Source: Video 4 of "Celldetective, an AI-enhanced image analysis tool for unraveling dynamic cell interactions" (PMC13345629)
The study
The authors present no-code software that segments, tracks and measures mixed cell populations in time-lapse microscopy. Here, primary human NK cells (effectors) are co-cultured with MCF-7 breast tumour cells (targets) in an antibody-dependent cytotoxicity assay; bispecific antibodies can link CD16 on NK cells to HER2 on targets. The exact line and antibody condition are not stated.

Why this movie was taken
It is a screen recording of the cell-pair viewer. Right: looping brightfield animation with target and effector positions overlaid, a frame counter and a contrast slider; the view can be zoomed. Marker colours encode a precomputed class or event status; the caption gives no key for each colour or shape. Clicking a reference cell draws line segments to its neighbours. Left: menus and time-series plot; dead_nuclei_channel_mean is propidium iodide, a dead-cell dye, in the reference cell; velocity_smooth and distance describe the pair. The neighbourhood is a 130 px circle. NK-tracking movies were taken at 0.157 µm per pixel, 1.73 min per frame; that this one was is likely, not stated.

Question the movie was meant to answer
How can a user inspect and annotate target-effector pairs, and what do the traces of a chosen pair show?

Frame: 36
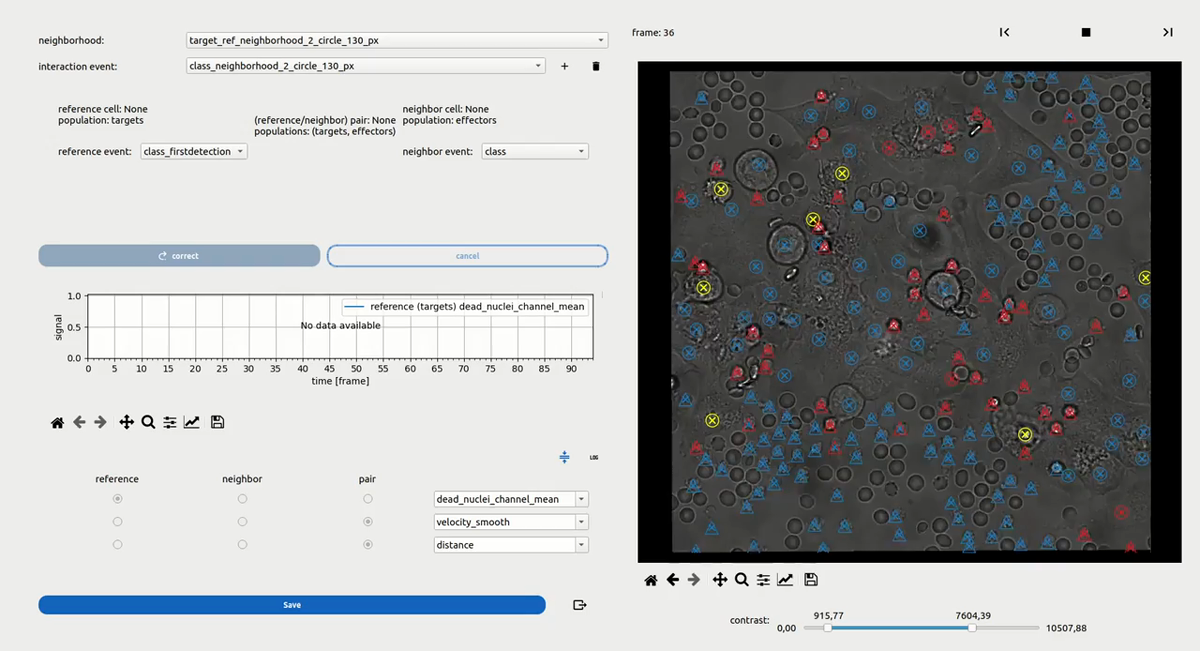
Human NK cells are hunting MCF-7 breast tumour cells in this co-culture. An NK cell normally crawls until it touches a target, forms a synapse and releases perforin and granzymes; perforin opens the membrane and granzymes trigger death. A bispecific antibody, if present here, would strengthen this by bridging CD16 on the NK cell to HER2 on the tumour cell. Propidium iodide reports the outcome, because it reaches DNA only once the membrane is breached. The viewer will ask, pair by pair, how NK distance and speed relate to that dye signal, within a 130 px neighbourhood (about 20 µm at the likely scale).

By frame 36, probably about an hour into recording, the encounter is well under way. Circles mark flat, spread cells and large rounded ones, so they are probably targets; triangles sit on small cells, probably NK cells. Several small cells press against or lie beside a rounded, thick-rimmed target, as expected for contact, though rounding could also be mitosis or loose adhesion. Granular, broken-looking patches suggest damaged targets. The many unmarked, smooth small discs are probably red blood cells carried over from the NK preparation. The differing marker classes cannot be read as live or dead without a key, and no cell is selected, so no dye trace yet tests any death.

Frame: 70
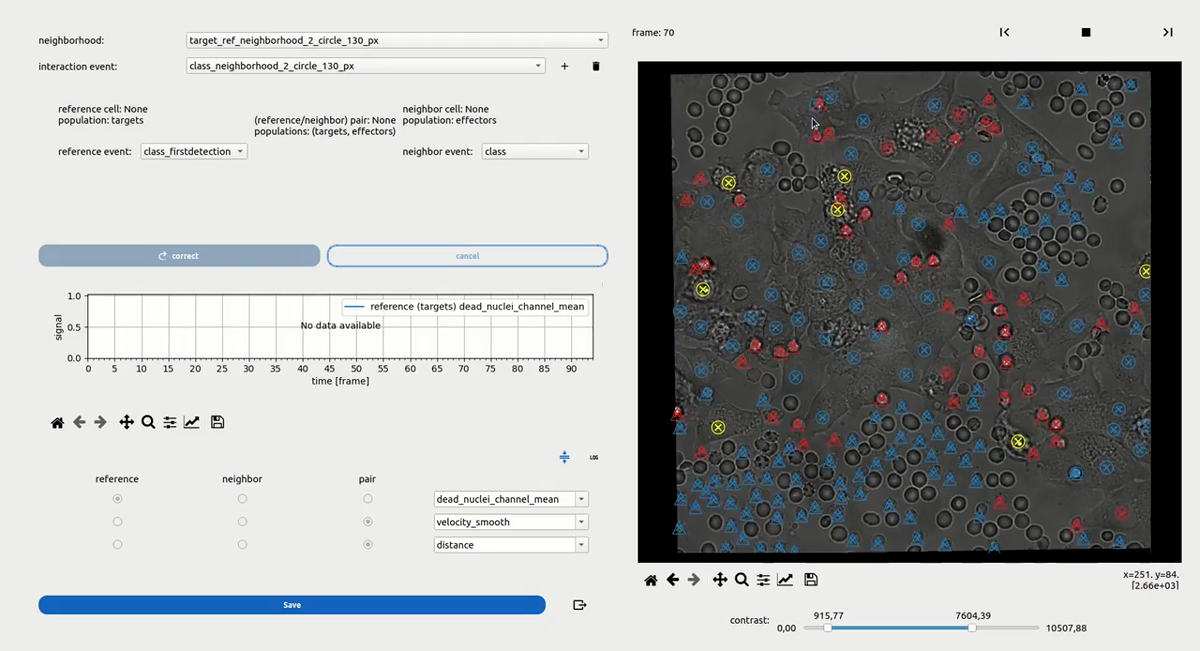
Two rounded tumour cells divide over these 34 frames, probably about an hour. In the one ringed by probable NK cells, a cleavage furrow cuts in at frame 40, two rounded bodies lie side by side at 41, and both are flat by about 52. The one beside the damaged patches becomes a dumbbell between 54 and 58 and has flattened by about 65. That is mitotic exit rather than killing: an actomyosin ring pinches each cell, then the daughters relax and readhere.

Other targets deteriorate with probable NK cells attached. A thick-rimmed cell at the field's edge, touched by two, becomes a smaller granular body with bright fragments by 48. Another target, flanked by three, turns into a blistered ball between 58 and 63. Blebbing and then lysis marked death of adherent targets under primary NK attack in other work (PMC5216932), but spontaneous death could look the same. Neither cell was selected. Two other targets gave propidium iodide traces flat along zero on a normalised axis, one of them only up to frame 54. No pair was displayed.

The more numerous triangle class sits on small textured cells between the smooth discs, so both classes still look like NK cells. They may separate those on the tumour layer from those off it, as in a companion recording.

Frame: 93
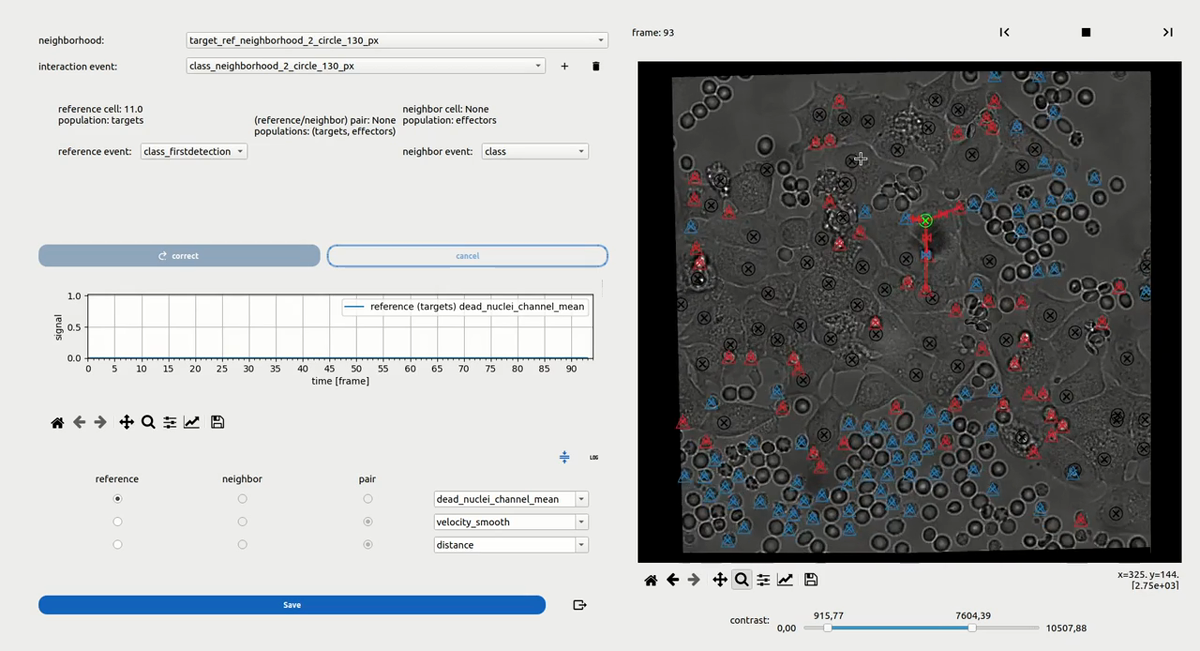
Target 11, the tumour cell selected here, stays flat and apparently intact while small cells move around it, so nearness alone has not produced visible killing. When its links first appear, two likely effectors sit below it, just beyond the 130 px circle, and others lie beside it. Over the next 24 minutes or so, one of the lower pair retreats to almost twice the circle's radius, nearly 40 µm at the likely scale, while the other drifts slightly closer and enters the circle. The upper neighbour also moves in, to roughly half the radius. All four links persist; the two lower ones simply line up.

So these NK cells behave individually: one disengages while others hold, which favours reversible probing over a fixed synapse, although drift of loosely attached cells could look similar. The mark on each link switches as a cell crosses the circle, so it probably reports proximity rather than attack. Target 11's propidium iodide trace lies along zero, giving no sign of membrane breach, but the axis is normalised, so a small rise could be hidden, and no pair trace is shown.

Elsewhere, the blistered clusters persist and most other targets remain spread.

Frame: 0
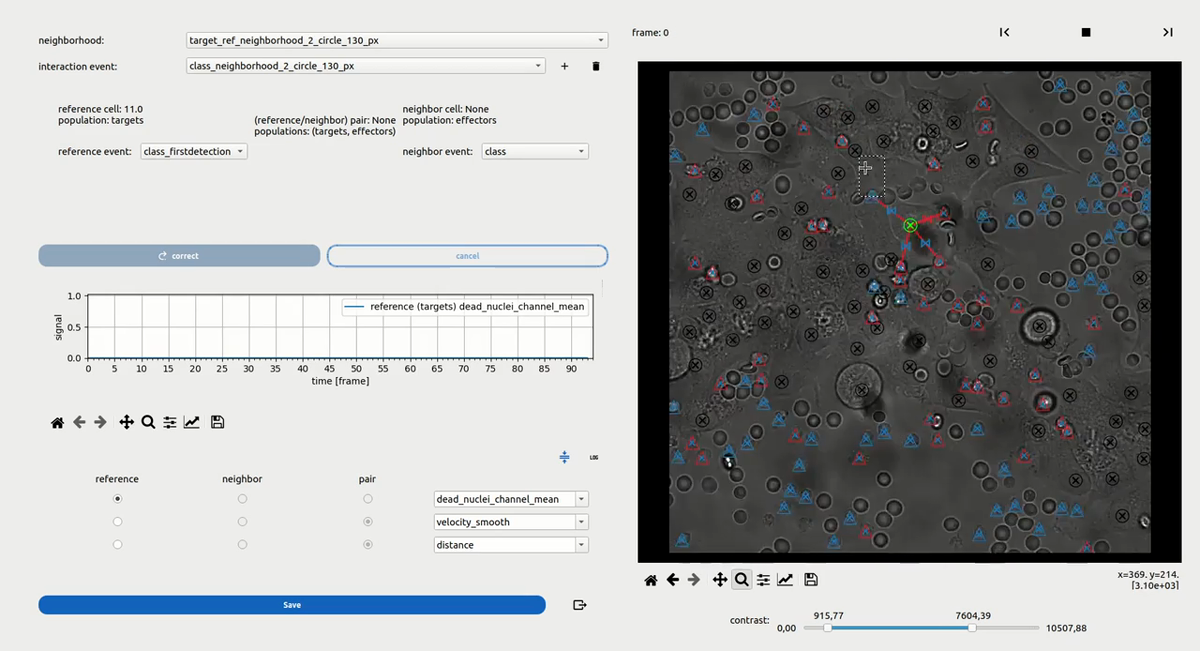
The recording has looped, so this is the start of the co-culture, not recovery after frame 93. Four likely effectors are linked to target 11, but probably only one lies within its 130 px circle; the other three sit just beyond, at about 1.1 to 1.3 times its radius. A file of small cells runs from there along a rounded tumour cell nearby. Target 11 is flat now and still flat at frame 93, with its dye trace along zero, so early proximity did not lead to visible killing.

Comparing start and end, smooth discs and small cells go from sparse to packed at the bottom of the field. Passive settling or drift probably brought the discs there, since red blood cells cannot crawl. One effector class carries unmatched inner marks now but matched ones at frame 93, so its scored event, unidentified here, probably occurs during the recording.

One correction: granular patches already exist at frame 0, some where smoother spread cells later lie, so granularity alone is weaker evidence of NK damage than I suggested.

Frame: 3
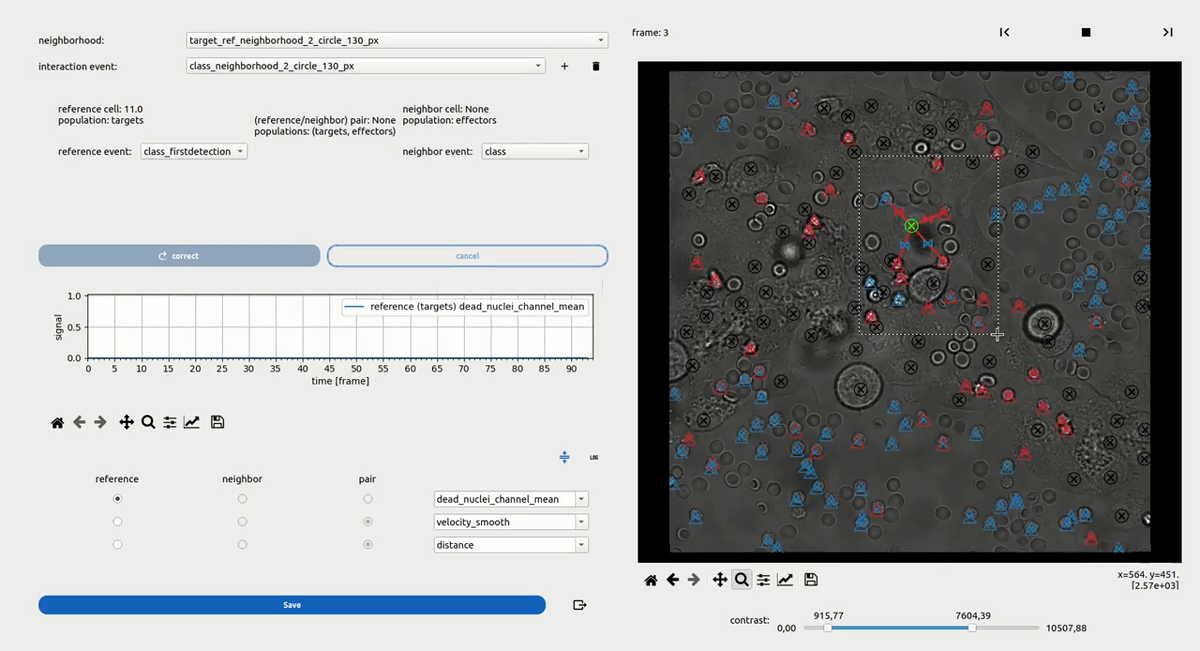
The NK cells and tumour cells keep their places while the loose cells around them are still settling. Over these three frames, about five minutes at the likely rate, spread targets barely move and the file of small cells stays beside its rounded neighbour. The smooth discs are reshuffled within single frames, and dark, blurred bodies appear and vanish, probably cells drifting above the focal plane. This strengthens the reading of passive transport for the discs.

The rounded tumour cell below target 11 gains a sharper, thicker rim. It may be rounding up, consistent with the mitosis I favoured later, but focus also shifts, since discs fade. Target 11 stays flat with likely effectors around it and no visible dye rise.

One correction: many cells in that one effector class switch their inner marks almost together by frame 1, so the scored event is early and probably reflects how status is assigned, such as presence from the start, rather than synchronised biology.

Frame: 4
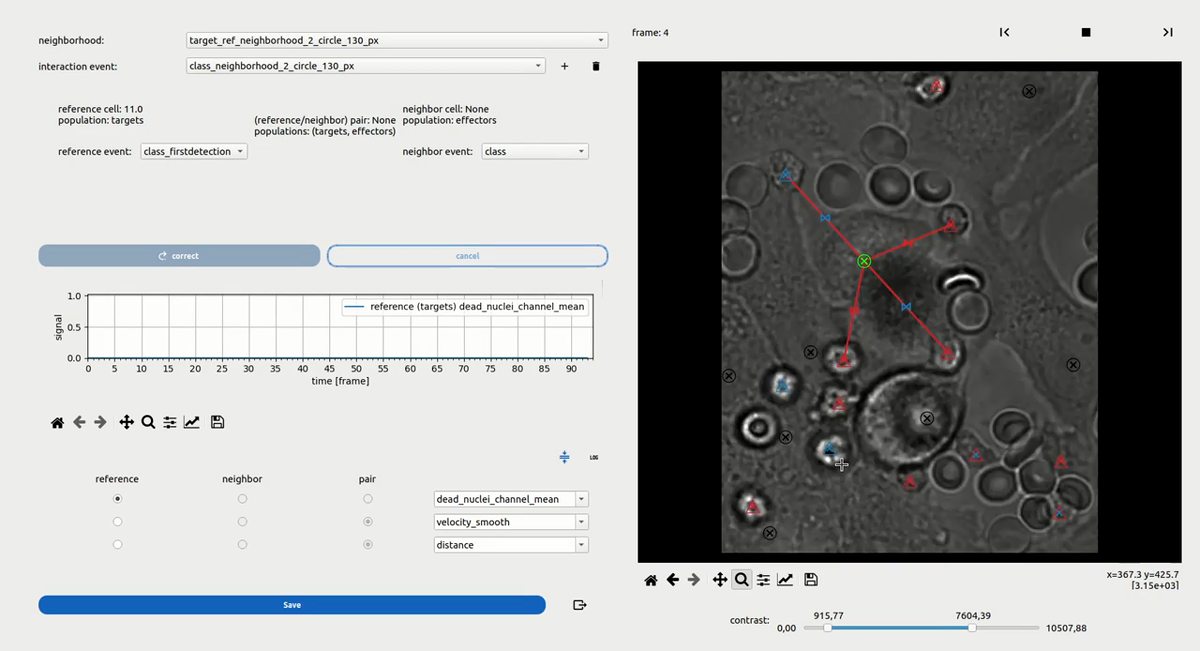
NK cells near target 11 differ in what they touch, and one step of magnified view, under two minutes at the likely rate, separates being near from being in contact. Of its four linked effectors, the one below and to the side actually lies against the rounded tumour cell, so a link need not mean a synapse with target 11. The upper one moves from roughly 20 to 23 µm away at the likely scale, and the mark on its link switches as it leaves the 130 px circle. That is a plausible crawling step but close to measurement error; the others barely shift. Target 11 stays flat, without blebs or a visible dye rise.

The likely NK cells are small and textured, unlike the smooth discs, whose cupped, edge-on profiles support red blood cells. Some effector markers lie among the discs, where overlap partly hides the cells beneath.

The rounded target keeps a smooth, thick rim, still compatible with mitosis, though no chromosomes are resolvable.

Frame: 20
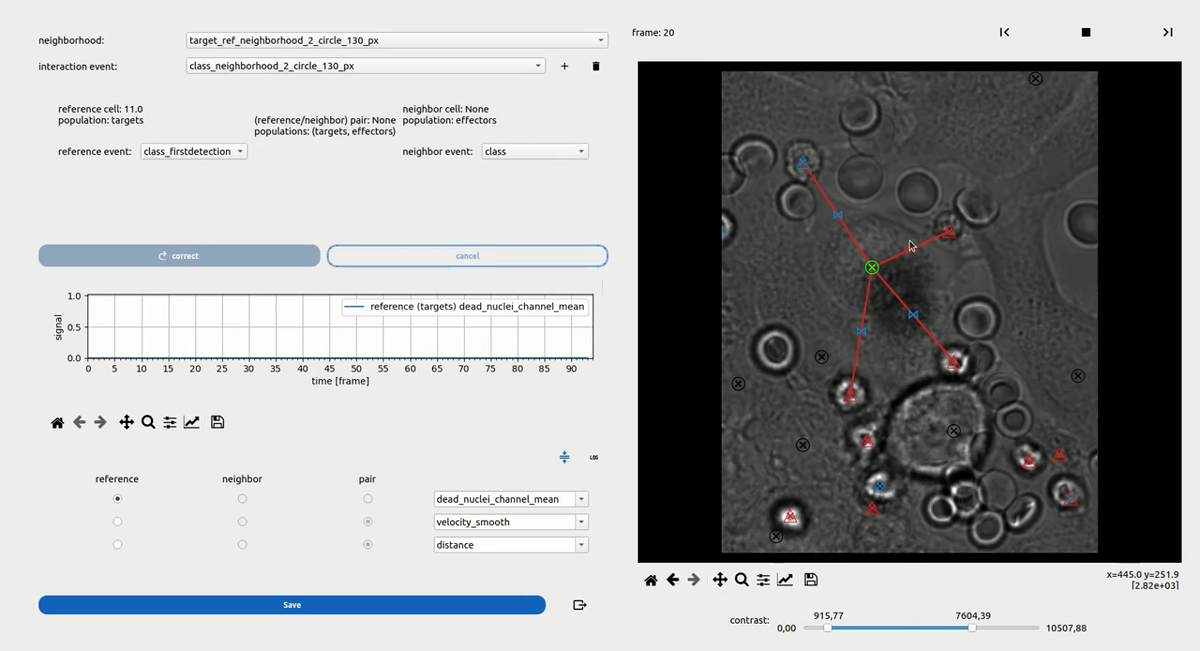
NK cells split between holding and moving over these 16 frames, about 28 minutes at the likely rate. The one lodged between target 11 and the rounded tumour cell barely shifts. A lasting contact would allow synapse formation, yet neither target blebs or collapses, and target 11's displayed dye trace stays along zero. Another linked effector ends about a quarter farther from target 11, outside the 130 px circle.

A likely NK cell that began just outside the file of cells beside the rounded target lingers, then travels steadily away from about frame 12, at roughly 2.4 µm/min at the likely scale. Spread targets show only small shifts, so this looks like active crawling. One disc later shifts the same way, so flow may contribute.

The rounded target stays round but slightly oval, its interior evenly grainy. That still fits mitosis, without proving it.

Effector markers among the discs now sit on bright, textured cells, which supports reading them as NK cells partly hidden by red blood cells.

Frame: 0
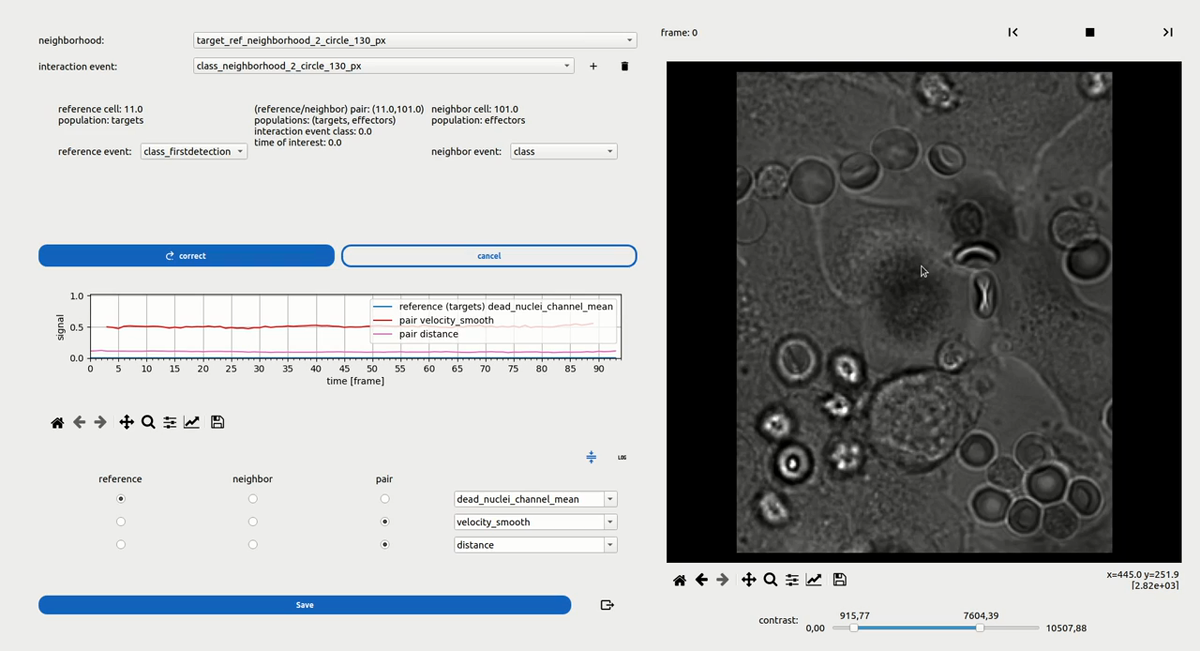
NK cell 101 stays near target 11 for almost the whole recording, and the tumour cell shows no visible sign of being killed. This first pair trace has a nearly flat distance, drifting slightly lower, and steady velocity. The dye trace remains along zero. The values must be rescaled, since these separations span tens of pixels, so velocity near 0.5 may mean little relative motion rather than movement. Its event time of 0 fits an association already present at the start. Failed activation, missing antibody or proximity without a synapse could all explain target survival.

The loop is back at frame 0, where the rounded neighbour has a granular interior and a thin, irregular rim. By frame 20 its rim is thicker and smoother, supporting the rounding and cortical tightening expected on entry to mitosis, although focus contributes.

One correction: I generalised too far in favouring passing encounters around target 11, since this pair is persistent.

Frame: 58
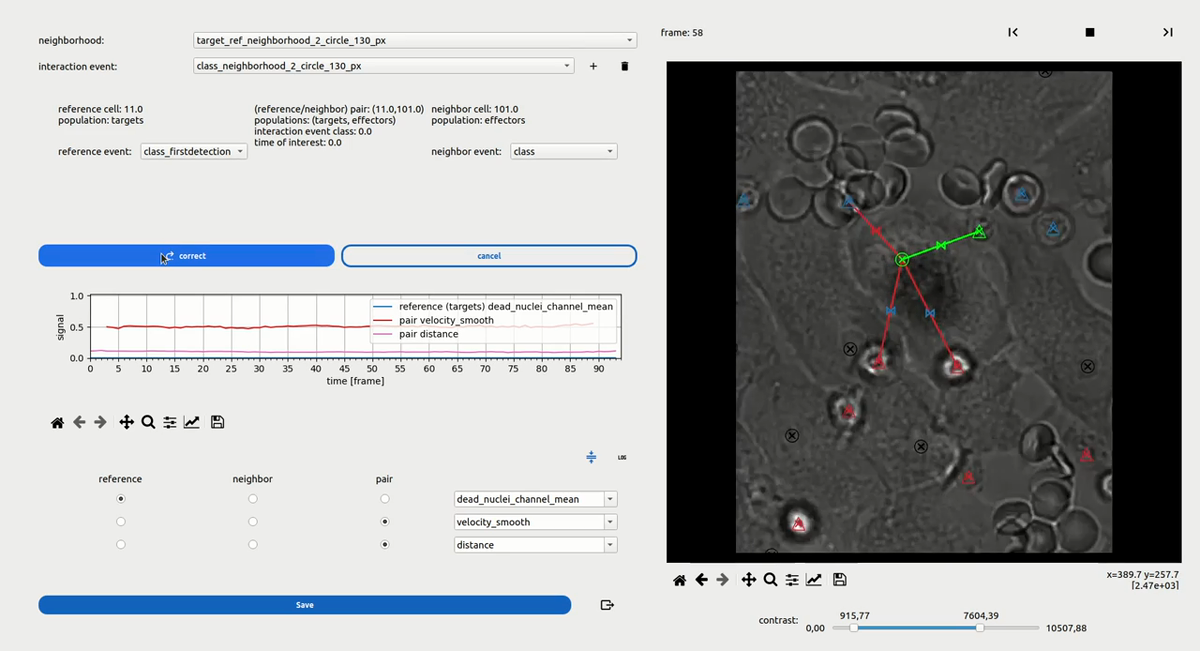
The rounded tumour cell below target 11 divides. It is still one thick-rimmed sphere at clock frame 39; by 41, about 70 minutes after the start at the likely rate, a furrow has split its outline, and at 42 two bodies lie side by side. One is paler and flattens first. The other keeps a broken rim until about 50, and both are flat by 54 to 58. The sphere lasted about an hour, a plausible length for mitosis; an actomyosin ring then pinches the cell, and loss of cortical tension lets the daughters respread. Lysis by NK perforin could also erase a rim, but not produce a cleft and two intact bodies. No chromosomes are visible, and this cell's dye trace is not shown.

The two linked NK cells at its border stay there, but draw nearer each other as the sphere splits and flattens, perhaps because they adhere to its surface. Target 11 remains flat beside NK cell 101, with no blebs or visible dye rise. Another effector comes about 30% closer to it after frame 47, and its pair mark switches as it enters the 130 px circle.

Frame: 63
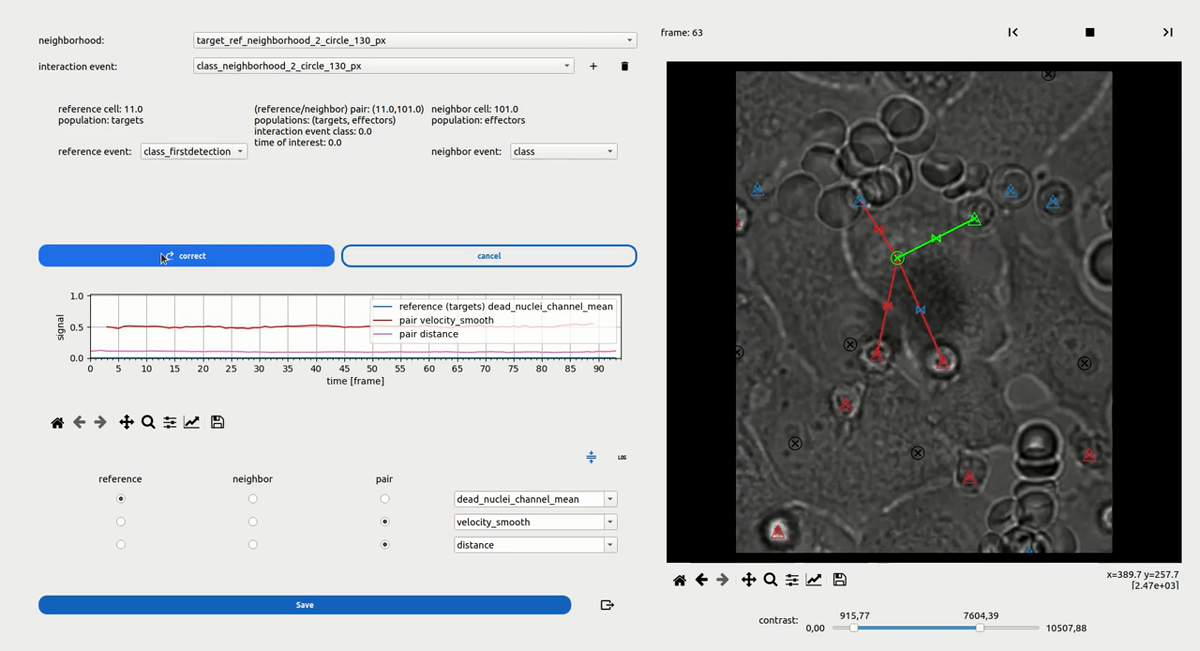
Target 11 remains flat and intact with NK cells at its sides, so over about nine minutes at the likely rate contact or nearness still has not turned into visible killing. The two NK cells at the former rounded neighbour's border hold their spacing until frame 62, then come about 15% closer to each other in the last step. The left one's pair mark switches at frame 63 because it has edged back inside the 130 px circle around target 11, so the switch probably reports proximity, not a lytic hit. Small moves like these fit probing or adhesion to the tumour-cell surface, though one step is weak evidence.

Below them, the smooth discs tumble and several end stacked face to face, edge-on. This resembles rouleaux, which red blood cells form passively in protein-rich medium, and strengthens that identification.

One correction: because these NK cells close in again after the rim has gone, rim failure cannot be the whole explanation for their approach.

